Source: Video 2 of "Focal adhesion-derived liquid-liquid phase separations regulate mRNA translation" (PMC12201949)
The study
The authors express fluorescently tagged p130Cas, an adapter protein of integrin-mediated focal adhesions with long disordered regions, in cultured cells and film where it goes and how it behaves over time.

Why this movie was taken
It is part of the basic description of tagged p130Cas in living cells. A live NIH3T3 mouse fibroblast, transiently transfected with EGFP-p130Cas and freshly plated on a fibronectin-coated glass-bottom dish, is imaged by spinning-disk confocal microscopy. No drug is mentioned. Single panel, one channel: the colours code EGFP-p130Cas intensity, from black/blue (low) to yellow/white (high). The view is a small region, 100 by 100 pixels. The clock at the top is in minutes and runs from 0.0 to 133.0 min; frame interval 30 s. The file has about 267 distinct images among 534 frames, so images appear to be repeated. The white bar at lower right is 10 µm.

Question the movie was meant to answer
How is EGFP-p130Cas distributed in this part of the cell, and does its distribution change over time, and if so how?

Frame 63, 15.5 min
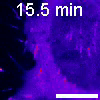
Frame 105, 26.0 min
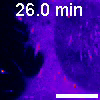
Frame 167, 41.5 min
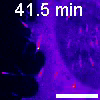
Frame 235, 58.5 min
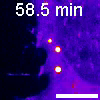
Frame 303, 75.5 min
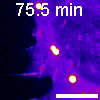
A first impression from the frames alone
Round p130Cas bodies arise at or beside adhesions and then leave them. Frames: a very bright point builds at the tip of the paired adhesion (39.5-41.5 min). By 45.5 min several points lie on that adhesion, with separate round bodies deeper in. By 49-50 min another body leaves the same adhesion while the adhesion loses p130Cas. A later body (85.5 min) starts beside a margin cluster. Established: focal adhesions gather multivalent p130Cas partners and kinases. Inference: adhesions nucleate condensates and release them as free bodies, so adhesion material would have a second, detached state. Transfer of material is not shown, and soluble protein could supply most of the growth.

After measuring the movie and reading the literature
Bright protein droplets form at adhesions and leave
In this fibroblast, one bright round body of tagged p130Cas grew on a focal adhesion and moved off into the cytoplasm and others first appeared beside adhesions, as the source paper already reports; whether adhesion material fills the bodies is untested.

Focal adhesions are the sites where a cell grips its substrate, and p130Cas is one of their adapter proteins. The first reader saw round p130Cas bodies arise at adhesions and leave them. Five new bright points could be followed in this one cell. Two start inside an adhesion, but only one is seen both growing there and leaving.

A point builds at the tip of the paired margin adhesion from 39.5 min. It never leaves as a body; it fades by about 47 min, possibly absorbed by its neighbour. That neighbour starts higher on the same adhesion at 44.0 min, grows in place for about five minutes, then steps off inward between 49 and 52 min. A third body is first seen 1.3 µm from the adhesion and moves inward. A fourth appears within one 30 s interval near a cytoplasmic adhesion. A third of random positions are as close to an adhesion as these two, so closeness says little about their birth. The late body near 86 min begins at the margin, fades, and is probably the one seen again two minutes later.

The full sequence is clear in Videos 1 and 3, partial in Video 4 and undecidable in Video 5. In Videos 1 and 3, 25 of 34 bright-track starts lie on or within 0.36 µm of an adhesion, a zone of roughly a fifth of the cell; broken tracks make this approximate, and nine starts lie away from adhesions.

Formation on adhesions followed by release is therefore supported, though docking from another focal plane is not excluded. The idea that adhesion material becomes the body is untested and weaker. The emitting adhesion dims, but it began before the departure, and 5 of 7 silent adhesion regions dim as well; two do not. A focus or cell-wide change could explain this. One body gains at least 90% of its displayed signal off the adhesion, so soluble protein is the likelier main supply. That is inference from clipped data. Photoconversion, a membrane marker, several planes and cells without integrin engagement were not available.

The source paper already reports the main point: its title and abstract say the condensates derive and bud from focal adhesions. Fig 1B plots an emergence, Fig 1C uses this movie for fusion, and paxillin and FAK co-emerge. A 2026 paper describes adhesion-derived tensin 1 condensates. The finding is real but published. Expression at about 4-5 times endogenous limits its physiological meaning.

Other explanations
1. Bodies form in cytosol or above the focal plane and only dock on adhesions. About 25% as main origin; about 50% for A. For: A is abrupt, 32% null, 9 of 34 track starts in Videos 1 and 3 are away from adhesions. Against: the tip point and C grow in place; 25 of 34 start at adhesions.
2. Membrane vesicle carrying adhesion cargo. About 5%. For: no membrane marker, inward travel. Against: growth to at least 1.4 µm, fusion, FRAP and hexanediol.
3. Adhesion disassembly supplies most of the body. About 15%; a rival about supply only, compatible with formation on adhesions. For: the emitter loses signal. Against: early loss, 5 of 7 silent regions dim, growth after detachment.
4. Overexpression limits meaning rather than place of birth: about 4-5x endogenous, no obvious droplets in untransfected MEFs, spots in MCF7.
5. Drift, codec or colour artefact: under 2% for the bodies. A focus change remains possible for the dimming.

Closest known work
Nearest: PMC12201949 (source, opened in passages): same phenomenon and claim. What is left: this birth event in Video 2, the dimming of silent adhesions, and growth after detachment, none of them a new mechanism.
PMC13396368 (opened in passages, Nat Commun 2026): endogenous tensin 1 condensates on adhesion disassembly or limited integrin engagement, reversible reservoirs of adhesion proteins. Same: a detached state of adhesion material. Differs: tensin 1, other cells.
PMC8791637 (opened in passages): p130Cas and FAK phase separation promotes nascent adhesions. Same protein; no departing bodies in passages read.
PMC11166923 (abstract only, not opened): talin/vinculin phase separation on membranes.
Lee 2023, tensin 1 at adhesion disassembly: seen only as a citation.

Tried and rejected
Nearness as evidence of origin for A and B: rejected (32% null). Dimming as proof of transfer: rejected, 5 of 7 silent regions dim. First dimming measure used a background region that rose from 43 to 54, so it was repeated with fixed or local background. The nearest-neighbour tracker jumped from B to the tip point and C; B and C were followed from a check. The census in Video 2 fragments tracks and was not used. Mass balance was not attempted because the scale saturates.

